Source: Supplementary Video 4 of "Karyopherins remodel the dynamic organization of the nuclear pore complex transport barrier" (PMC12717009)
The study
The authors use high-speed atomic force microscopy (HS-AFM) on nuclear pore complexes (NPCs) isolated from budding yeast to study the central channel, which holds disordered FG-repeat domains and, in some NPCs, a dense structure called the central plug (CP).

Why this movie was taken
To look at a mutant with fewer FG repeats. The ΔFG NPC lacks FG domains from several nucleoporins (about half the wild-type FG-repeat concentration), leaving mainly GLFG domains. This one has a CP (+CP), marked by the magenta arrow. It is a single zoomed-in, cropped view in buffer on coated mica, smoothed and enlarged. There is no fluorescence: colour is height, from black/dark blue (low, to -20 nm) through cyan and yellow to red (high, 5 nm), set relative to the NPC scaffold. One image per 150 ms, printed clock 0 to 9.90 s, real-time playback. Scale bar 10 nm. The paper's text cites Videos 4 and 5 in the opposite order; the caption and arrow support +CP.

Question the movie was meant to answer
How do the CP and the material around it in the channel behave over seconds in this mutant, in position, shape and height?

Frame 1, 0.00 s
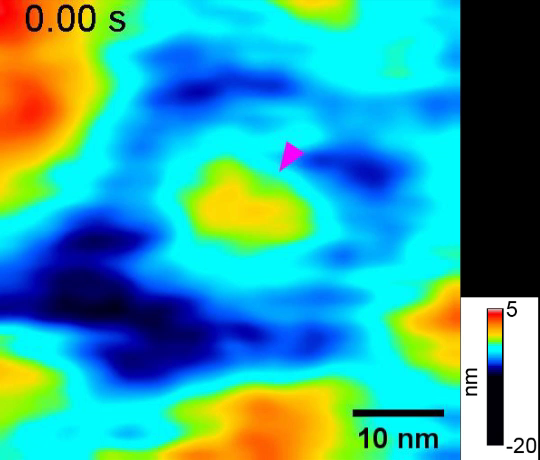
The nuclear pore complex is a ring of folded nucleoporins, and disordered FG-repeat domains extend from its inner wall into the central channel. In cells these chains form a crowded barrier that hinders large inert molecules, while nuclear transport receptors (karyopherins) cross by binding the FG motifs briefly and reversibly. This mutant keeps about half the wild-type FG repeats, mostly cohesive GLFG domains, so the movie asks whether a thinner FG layer still surrounds and holds a central plug, and how both move over seconds. The plug's makeup is debated; other work suggests transport receptors and cargo caught in transit, probably held by FG contacts. An isolated pore has no RanGTP gradient or supplied energy, so any motion here should be mainly thermal, with some possible push from the tip.

At the start the plug is in place, a compact, slightly lopsided mass about 13 nm across that rises close to scaffold height. A lower shoulder of material surrounds it, possibly FG chains or the plug's own flanks. Beyond that, the channel drops into an uneven moat, shallow on most sides but deepest on one flank, several nanometres below the scaffold. Higher scaffold domains border the channel. The FG material therefore looks unevenly spread, though one frame cannot show whether that lasts.

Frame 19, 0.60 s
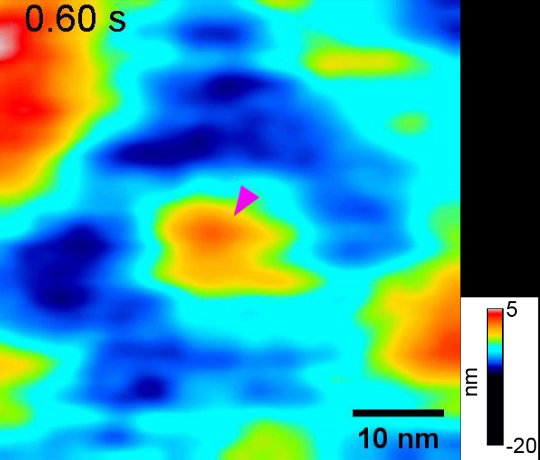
The plug stays in the channel but is not rigidly fixed. Its top loses a couple of nanometres, sinking to the level of its shoulder for one image at 0.30 s, then reappears at 0.45 s at its starting height but about 5 nm nearer the largest scaffold domain. By 0.60 s it has swung back to lie roughly 5 nm from where it began, and it now stands about 2 nm above its starting height. The scaffold shifts less than this, so drift alone is unlikely to explain the moves. A tilting or bobbing body held by short-lived, multivalent FG contacts could do this. Displacement by the tip, or movement during the line-by-line scan, could also produce so brief a dip.

The surrounding material rearranges too: the deep pocket shrinks and its floor rises by about 1 nm, while the moat on the opposite side deepens to match it. The initial unevenness therefore weakens within a second, probably as mobile FG chains redistribute, though the plug's own shift uncovers some of the new low ground. The scaffold domain below the channel also looks smaller, so the rim fluctuates as well.

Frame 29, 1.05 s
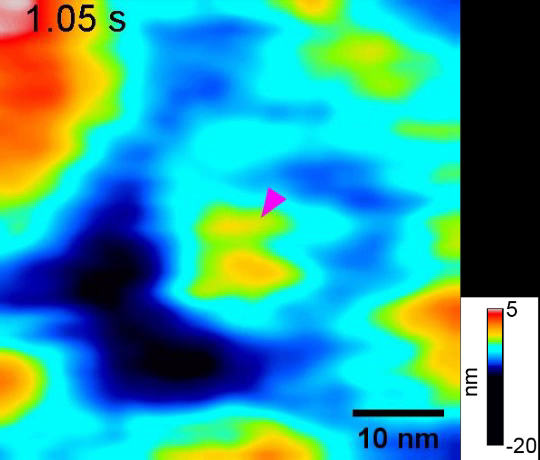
The channel material swings to a new imbalance over three successive images rather than in a one-image flicker, with the largest step in the last. Separate hollows on one flank of the plug merge and deepen into a continuous trench, its floor now more than about 7 nm below the scaffold reference, while the moat across the plug fills by up to about 3 nm. Mobile GLFG chains may have collapsed or shifted away from the trench. A deep trench need not be empty, since the tip can pass through sparse, fast-moving chains.

The plug moves first: at 0.75 s it lies about 5 nm nearer the large scaffold domain, and by 0.90 s it has largely come back, while the scaffold shifts by only 1-2 nm. Its raised top meanwhile narrows and drops by roughly 2 nm, and by 1.05 s it has two peaks. Tilting or internal rearrangement would fit; the shallow saddle could also come from movement between scan lines. Returning from this excursion, and staying in the channel as low material is lost along one flank, suggests that the plug retains support elsewhere, probably through the remaining FG contacts.

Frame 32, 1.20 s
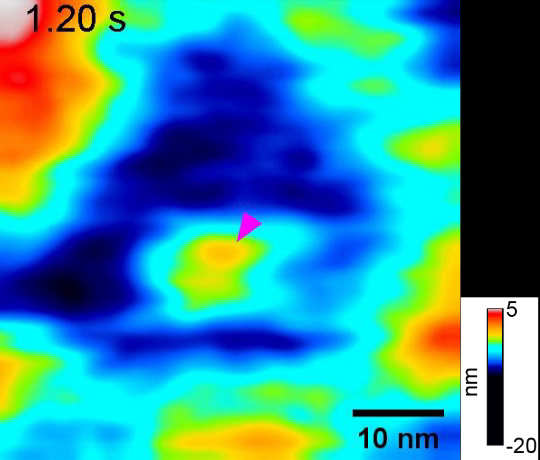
The channel material reverses its imbalance within one 150 ms image. The broad shelf on the side that had been filling drops by roughly 3-4 nm, while the trench across the plug partly fills and narrows to a shallow strip. Only the trench's deepest end, beside the plug, stays low. The plug shifts about 3 nm back toward the filling trench, but the lowered region is far wider than that, so the plug's displacement alone cannot explain it. GLFG chains probably collapsed or dispersed on one side and became more crowded on the other, though fast chains the tip no longer registers would look the same.

The plug's raised top shrinks but keeps about the same height, and its higher peak switches ends, which favours rocking or reshaping over sinking. The scaffold shifts less and not uniformly, so drift explains only part of this. Though low ground now borders much of it, the plug stays in the channel, presumably on contacts that are deeper or too mobile to image.

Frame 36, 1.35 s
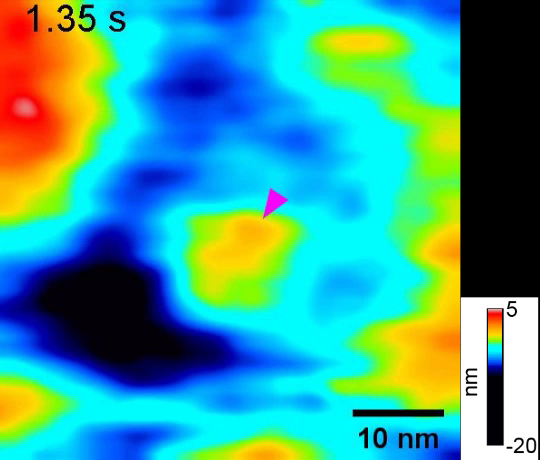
The channel material becomes lopsided again, in a new pattern. The broad shelf that dropped at 1.20 s regains roughly 3 nm in one image, so its loss was transient, more like GLFG chains fluctuating than a lasting collapse. Meanwhile, the deep end of the trench beside the plug widens into a pit about 20 nm long, with its floor below the darkest resolvable level (about -7 nm), and the rest of the trench mostly fills. Chains probably redistributed away from this flank, though sparse, fast ones could remain unseen.

The plug moves about 3 nm away from the pit toward the recovering shelf, while nearby scaffold domains shift 2-4 nm the opposite way, so common drift cannot explain its move. Its raised top broadens at nearly the same height, favouring rocking or reshaping over rising. Contacts on the better-filled flanks may hold or draw it there, but its displacement could equally have helped open the pit, and tip forces could contribute.

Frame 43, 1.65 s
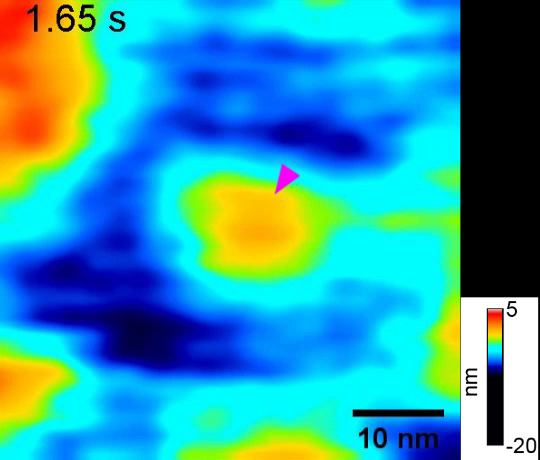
The deep flank of the channel partly refills while material thins on another side. Its floor rises over two images, first breaking into separate deep pockets and then retaining only one near the darkest resolvable level; the original depth, and so the full gain, cannot be read. Even so, this flank still holds the lowest ground in the channel, as it has in nearly every image so far, so the extreme depth at 1.35 s was brief but the pit itself was not. Meanwhile the moat across the plug from the deepest remnant drops by perhaps 2-3 nm into a long hollow. GLFG chains probably moved back into the pit, though slower or denser chains would also register as higher ground.

The plug broadens and gains roughly 1 nm at 1.50 s, then returns to about its earlier height but stays wider, which suggests rocking or reshaping. It ends about 4 nm nearer the new hollow, but the scaffold shifts about 3 nm the same way, so drift explains most of that. A thin ridge now links plug and rim; it could be an FG tether, but it lies along a scan line and appears in one image only.

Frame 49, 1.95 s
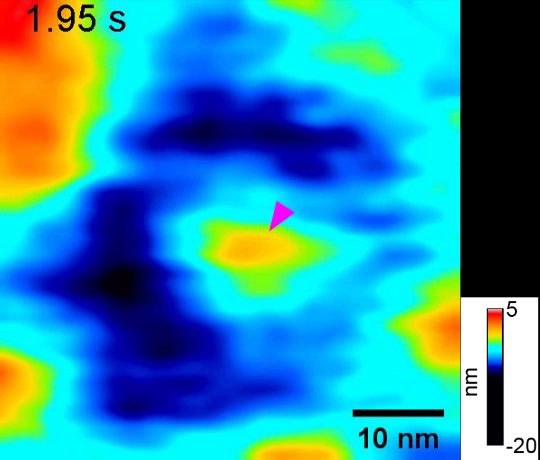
The channel opens low ground along two flanks of the plug, one after the other. The flank that had been refilling sinks first, at 1.80 s, back to a broad pit below the resolvable floor, so material lost from this side is only briefly replaced. That side may hold fewer or more weakly engaged GLFG chains, or simply lie over a deeper part of the channel wall. By 1.95 s the pit narrows into a long trench, while the moat that hollowed at 1.65 s, briefly shallower, deepens by perhaps 2 nm. Only a shallow saddle separates the two.

The plug's raised area contracts abruptly at 1.80 s, then partly broadens again, with its peak roughly unchanged. Most of the loss is on the side facing the second trench, before that trench deepens, so tilting or reshaping fits better than sinking; scaffold shifts of 1-2 nm explain only part. The ridge to the rim is gone, so if it was a tether, it was fleeting. The plug stays in place, probably held from its remaining flanks or below.

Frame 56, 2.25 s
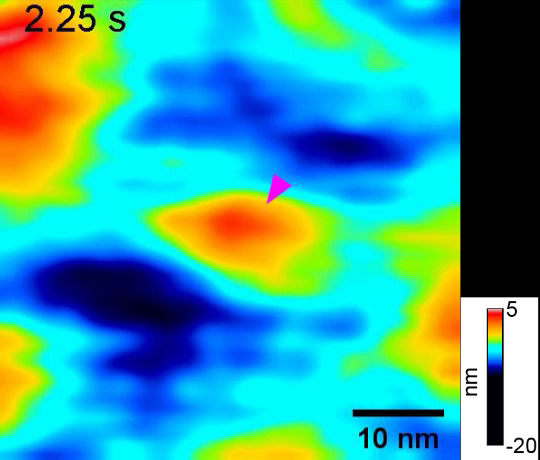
The plug briefly sinks or tilts within thinning FG material, then emerges broader and higher as much of that material refills. At 2.10 s its raised top shrinks to a cap about 7 nm long and drops by perhaps 1 nm, while low ground nearly encircles it. By 2.25 s the top spans about 20 nm and peaks roughly 3 nm higher than the cap. Such growth in one image is hard to explain by rocking alone; chains or other channel material may have crowded onto the plug, though altered tip contact could exaggerate it.

The plug moves about 5 nm toward the recurrent pit, then nearly 6 nm away; scaffold shifts of roughly 1-3 nm explain only part. As it rises, the opposite trench shrinks to a short remnant and the gap to the nearest side rim fills to a shallow bridge. The pit stays near the resolvable floor, so a uniform height offset cannot explain the refilling. This flank's repeated depletion strengthens the case for sparser or weaker GLFG contacts there.

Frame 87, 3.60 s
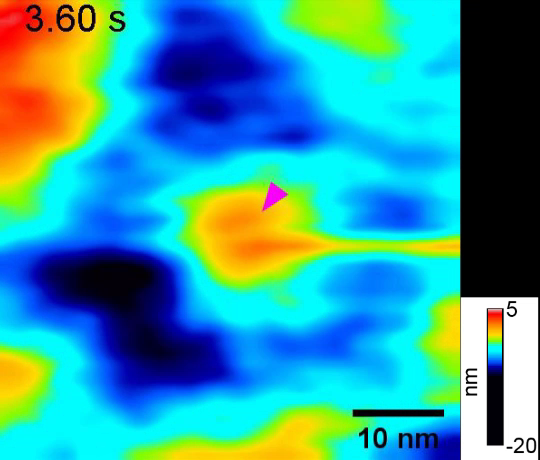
The plug falls and recovers repeatedly, without leaving the channel. Its top is about 19 nm wide and rising at 2.55 s, peaking near 3 nm by 2.70 s. It drops by more than 2 nm at 2.85 s, stands fully up again at 3.00 s, its tallest so far, then drops by nearly 3 nm at 3.15 s to low, flat patches. Only by 3.60 s is it one tall mass about 15 nm wide, close to its position at 2.25 s. Falls and rises of this size between successive 150 ms images fit a body tilting or sinking among FG chains and re-emerging better than disassembly. Flat, separate patches could also come from movement between scan lines.

The recurrent pit splits and shifts but never fills, then rejoins and deepens as the plug re-forms, so this flank probably has persistently sparse or highly mobile GLFG chains. Across the plug, a second depression deepens nearer the large scaffold domain, while its former deepest end fills.

A thin ridge again joins plug to rim, but only one or two scan lines thick and straight along the scan, as tip dragging or a tracking error would make it. A transient FG tether is possible but less likely.

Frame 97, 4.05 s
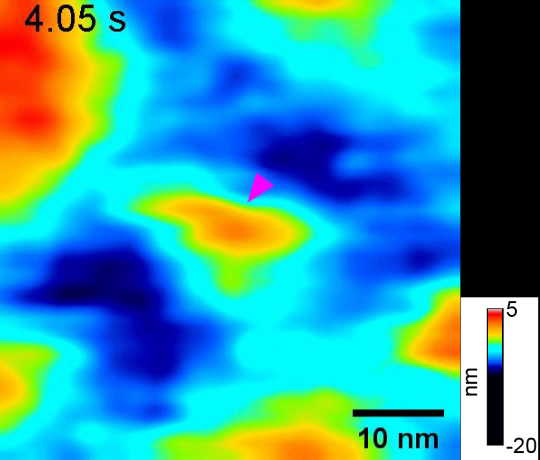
The plug changes shape while staying almost where it was, so the remaining FG contacts seem to hold it loosely, free to rock. It stretches into a two-lobed body about 16 nm long at 3.75 s and becomes compact again, slightly higher, at 3.90 s. By 4.05 s it is a slanted wedge about 20 nm long with a small side lobe. The peak changes little, which favours rocking or reshaping over sinking, though movement between scan lines could exaggerate the outlines.

The low ground across the plug also relocates. The depression near the large scaffold domain shrinks at 3.90 s, then a new hollow opens roughly 10 nm away, just where the plug's flank pulls back. GLFG chains may have moved between these sites, but the plug's retreat could itself expose the hollow.

The recurrent pit persists but its floor rises mostly into the resolvable range, so even this sparse flank partly refills. The ridge to the rim vanishes within one image, again leaving tether or tip artefact undecided.

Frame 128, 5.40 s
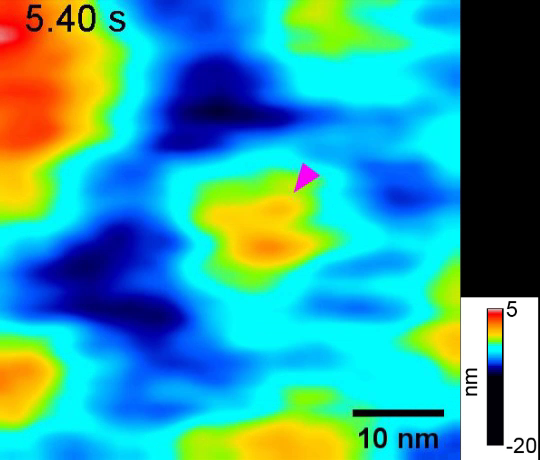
The plug drifts toward the large scaffold domain and back without escaping, so it behaves like a body loosely held by several reversible contacts. It broadens and rises at 4.20 s and again at 4.80 s, then by 4.95 s lies about 5 nm nearer that scaffold with a smaller, lower summit. At 5.10 s it peaks roughly 2 nm higher and one end nearly touches the large scaffold. At 5.25 s it stretches back across the channel to its broadest so far, about 21 nm, with a low arm reaching the rim on the far side. By 5.40 s it is lower, compact, about 5 nm back, and the arm is gone. The scaffold moves much less, so drift cannot explain this. The arm is 5-7 nm thick and so crosses several scan lines, which fits bridging channel material better than the thin ridges did.

The channel floor partly follows. The far flank hollows as the plug retreats from it, then partly refills on its return. But the low ground between plug and large scaffold domain reopens at 5.40 s, mostly outside the plug's former footprint, which favours GLFG chains thinning or becoming too mobile to register. The recurrent pit splits and rejoins but never closes, strengthening the case for a persistently sparse or mobile flank.

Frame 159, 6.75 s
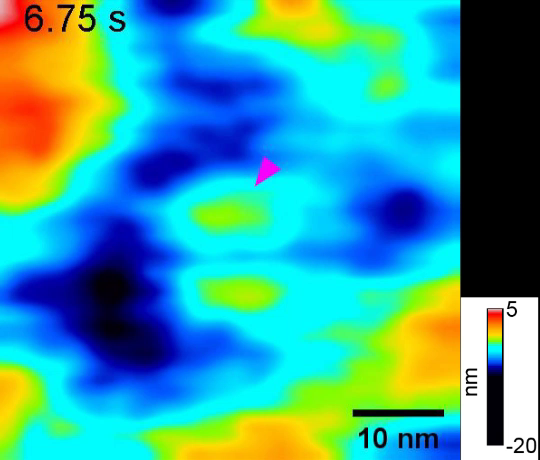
The plug repeats its reshaping and sinking cycle, ending with its raised mass parted into two low patches. It spans two lobes at 5.55 s, narrows and drops at 5.70 s, then grows to a broad body about 22 nm across and 1-2 nm taller at 6.15 s, and is a compact wedge at 6.45 s. By 6.75 s its peaks are perhaps 2 nm lower and about 9 nm apart. As at 3.15-3.30 s, sinking or tilting among FG chains fits better than breakage, especially as the gap runs along a scan line; one patch could instead be separate channel material.

The recurrent pit comes closest yet to filling, shrinking at 5.85 s to a small remnant about 6 nm below the scaffold reference and staying small at 6.15 s. By 6.75 s it is again below the resolvable floor, as the plug lowers, while some rim material rises, so a uniform height offset is unlikely. GLFG chains may thin there as the plug shifts its contacts, but at 3.60 s the pit deepened as the plug re-formed, so the coupling is loose. The pit beside the large scaffold domain repeatedly fills and reopens, which suggests a more readily refilled flank.

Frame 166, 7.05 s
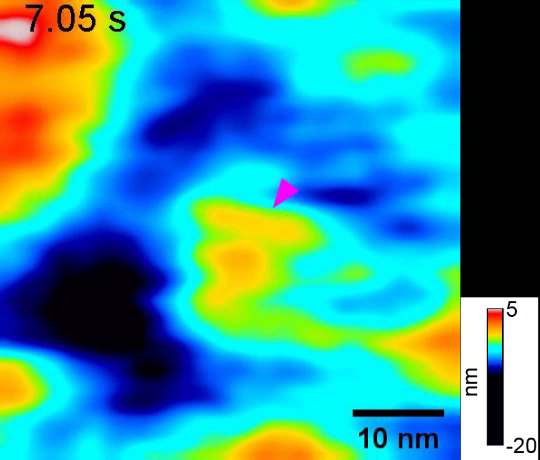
The plug re-emerges as a single, taller mass, which supports the 6.75 s reading that it had sunk or tilted rather than broken. It first flattens further at 6.90 s, leaving one small raised patch on a low plateau. By 7.05 s its top spans the sites of both former patches, about 14 nm across, and peaks roughly 2 nm higher than either. A body rocking back up could do this, perhaps with FG chains crowding onto it.

The recurrent pit expands as the plug rises: its unresolvably deep core widens to about 11 nm, mostly in the last image. This again weakens any simple link between pit depth and plug sinking, and a uniform height offset cannot move the two in opposite directions. GLFG chains there may have thinned or shifted toward the plug.

On the opposite side, a raised arm now joins plug to rim. It bends and slants across scan lines, so it fits bridging channel material better than the earlier straight ridges did.

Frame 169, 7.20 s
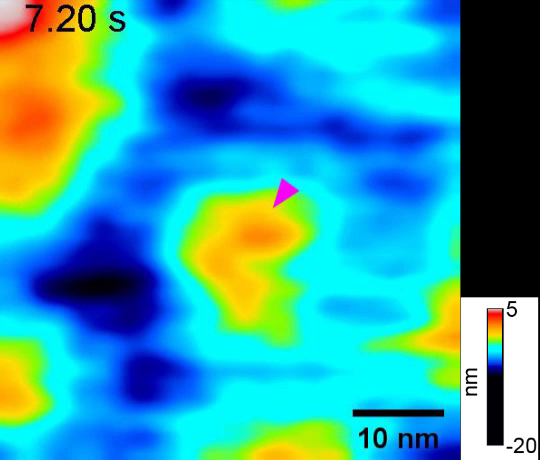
The recurrent pit partly refills within one image while the plug stays raised, again showing that the channel floor can change without the plug sinking. The pit's unresolvably deep core shrinks from about 11 nm across to a strip about 7 nm long and only 2 nm wide, and a ridge at least 2-3 nm higher than the former floor now separates it from a shallower pocket. GLFG chains probably swung back into this flank or slowed enough for the tip to register them. Nearby scaffold shifts by only about 1 nm, too little to explain the filling.

The plug condenses into one wedge, and its highest point switches to the end nearer the arrow at a similar or slightly greater height, as rocking or reshaping would produce. The curved arm to the rim is gone, leaving a short spur on the rim, so if FG chains or other channel material bridged there, the link was fleeting. The plug remains in place without it, so it presumably has other contacts.

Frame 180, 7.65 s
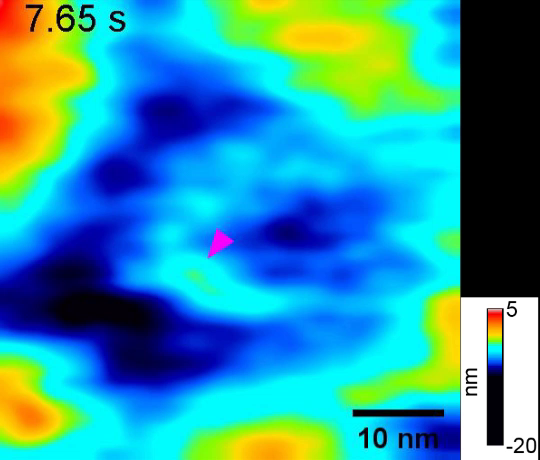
The plug loses almost all its raised profile in two images, its deepest apparent sinking so far. It first rises at 7.35 s into two lobes peaking near 2-3 nm, with a low bridge toward the large scaffold domain. By 7.50 s only a curved ridge and a small lobe stand up; by 7.65 s a narrow crest near -1 nm remains, and the former summit site lies roughly 6 nm lower, with a new hollow beside it. The upper rim rises meanwhile, arguing against a uniform height offset.

The plug may have tilted or sunk as FG contacts let go on one side, but partial loss, or motion too fast to image, is possible. The marked position moves about 9 nm toward the recurrent pit, yet the crest lies at the old footprint's edge, so some of this may be loss of height elsewhere rather than travel. The pit widens while the plug drops, so thinning or more mobile GLFG chains could have reduced its support. Whether the crest is plug or FG material is unclear.

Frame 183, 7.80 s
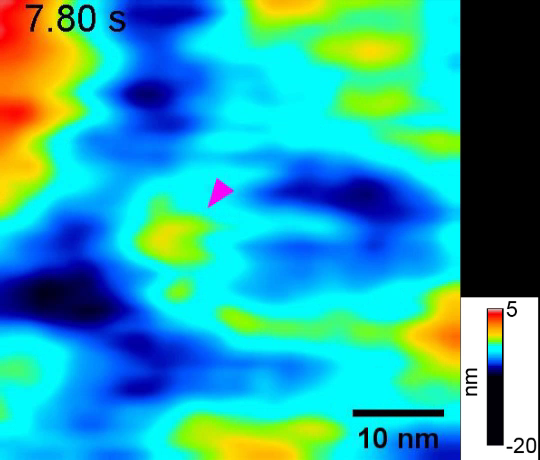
A raised mass returns in one image, so the plug's near-disappearance at 7.65 s was at least partly reversible and lasting loss of material now seems less likely. The mass is small, 8-9 nm wide, and peaks only near the scaffold reference, roughly 1.5 nm above the earlier crest, with a small separate patch beside it. It stands about 5 nm from that crest, on ground that rose by 3-4 nm, so the crest may have been only the plug's edge or FG material. It also lies some 8-9 nm from where the plug stood at 7.50 s, toward the large scaffold domain, while the scaffold has moved by only 1-2 nm. The plug may therefore be tilted or displaced sideways, and the marked mass could even be other channel material. Tilting back up through FG chains that re-engage it would fit; slower motion that the tip can again follow would look similar.

GLFG chains probably redistribute too. The recurrent pit's deepest core shrinks and retreats from the plug, while the hollow across the plug partly fills and a deeper one lies about 9 nm away, toward the rim. A low, roughly 20 nm ridge now runs to the rim, but lies nearly along scan lines, so a tether remains unproven.

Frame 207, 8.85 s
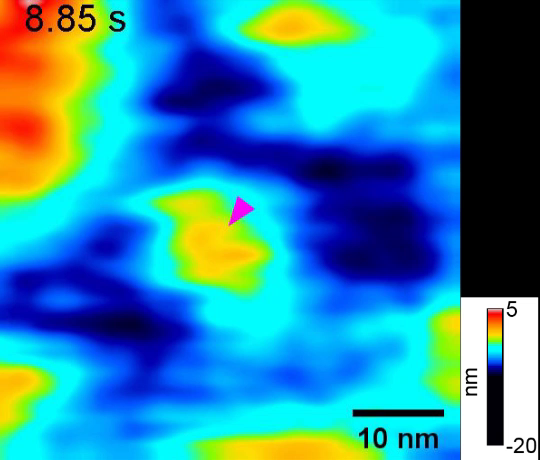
The plug recovers only partly from its 7.65 s low and spends the next second smaller, lower and off-centre. Its peaks mostly stay within 1 nm of the scaffold reference, about 1 nm below its usual height in the preceding seconds, and it sits some 3-4 nm toward the large scaffold domain. It returns to its old place only at 8.25 s, peaking near 2 nm. By 8.40 s it has jumped about 7 nm toward the large scaffold; by 8.55 s it has moved about 6 nm along a different line, ending still some 5 nm from its 8.25 s position. Most scaffold shifts are 1-2 nm and mean rim height barely changes, so neither drift nor a height offset explains this state. The plug may have exchanged FG contacts on one side for contacts on the other, though tip pushing remains possible.

The flank the plug has left opens in step with this. Nearly filled at 8.25 s, when the plug is back, it is low in every image from 8.40 s and by 8.85 s forms a pit about 14 nm wide, joined to a trench curving toward the large scaffold. The plug's retreat could uncover some of this ground; GLFG chains there may also be sparse or too mobile to register. The recurrent pit shrinks to a small remnant at 7.95 s, is deepest at 8.25 s while the plug stands tallest, and by 8.85 s surrounds a higher island. The ridge from the rim no longer reaches the plug at 7.95 s and is gone by 8.10 s.

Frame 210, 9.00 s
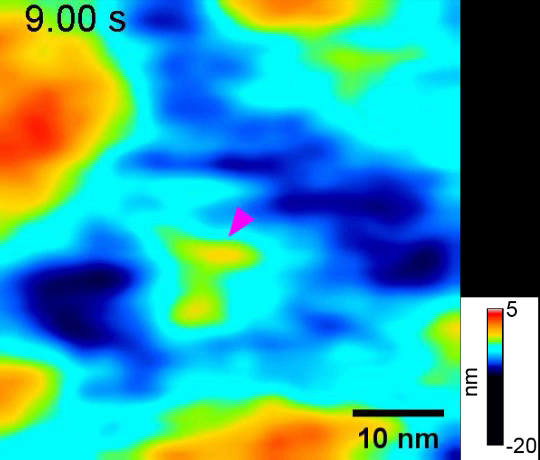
The plug tilts or partly sinks again, now almost as low as at 7.80 s, and stays off-centre. Its compact top narrows to two patches about 6 nm apart, joined by a low waist, and its peak falls by roughly 0.5-1 nm. Raised material drops on the side facing the trench but appears about 3-4 nm beyond the opposite edge, which fits a rocking body on exchanging FG contacts better than simple sinking. Scaffold domains spread in different directions and the one below the plug rises, so neither drift nor a uniform height offset explains this.

Low ground shrinks on both flanks. The trench toward the large scaffold gains roughly 2-3 nm and breaks into staggered strips, probably as GLFG chains return or slow enough to register. The flank the plug has moved away from loses about a third of its low area but stays well below the scaffold, so its opening has now lasted several images rather than flickering. The recurrent pit also becomes smaller and slightly shallower, losing its island and outlying lobes to form a single basin about 12 nm wide, its core farther from the plug. A deeper or wider pit is therefore not needed for the plug to sink.

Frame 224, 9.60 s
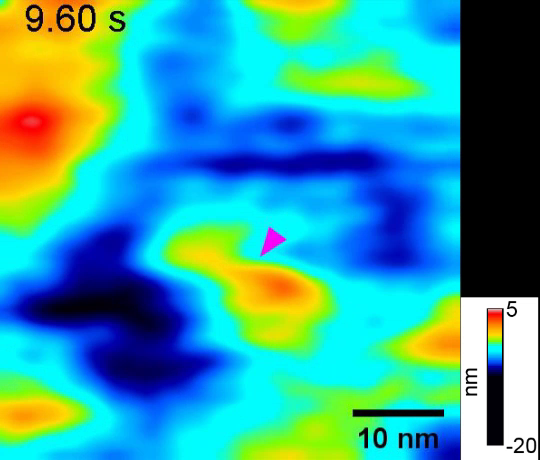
The plug ends its low, off-centre spell in one image. By 9.15 s it is one broad mass peaking about 3 nm higher and has moved some 4 nm back toward the middle of the channel, while most of the scaffold shifts by about 1 nm. Having been low and displaced for roughly 1.5 s and then restored, it must have kept some attachment or confinement throughout, probably through exchanging FG contacts. It then becomes notched, compact by 9.45 s, and at 9.60 s stretches into two lobes about 19 nm long. In that last step its summit shifts roughly 5 nm away from the recurrent pit; nearby scaffold moves by about 2 nm, so drift explains only part.

The far flank, open since 8.40 s, fills completely in the same image as the plug returns, which supports some link between plug position and that low ground, then partly reopens at 9.30 s. The recurrent pit stays small at 9.15 s, then from 9.30 s deepens to and below the resolvable floor and spreads around the plug's lower flank, about 18 nm long. GLFG chains there probably thin or move too fast to register, though the plug's shift may expose some low ground. The trench toward the large scaffold nearly closes at 9.45 s and returns by 9.60 s, but its straight path along scan lines makes its shape uncertain.

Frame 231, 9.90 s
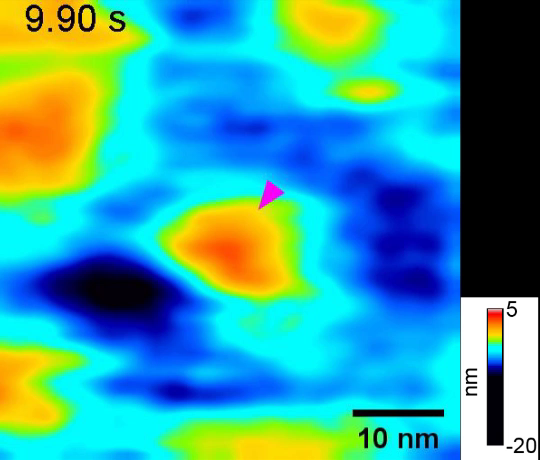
The plug pulls back from a stretched, two-lobed shape into one compact body, and the movie ends with it still held in the channel. At 9.75 s it broadens and shifts about 5 nm toward the large scaffold side; the rim shifts about 3 nm in nearly the same direction, so drift explains part of that but leaves roughly 3 nm of sideways motion. By 9.90 s it is a wedge about 15 nm wide, peaking perhaps 1 nm higher, as rocking or reshaping would produce.

The GLFG material again redistributes unevenly. The recurrent pit loses its outlying lobes, first below and then above, while its unresolvably deep core becomes compact, about 9 nm wide. Across the plug, the hollow mostly fills at 9.75 s, then reopens, while the trench toward the large scaffold shallows.

Over ten seconds, then, one flank stays persistently low while others fill and empty. The plug moves and changes height without lasting loss, even after a spell of about 1.5 s low and off-centre, probably on weak, exchanging FG contacts, though tip forces remain possible.

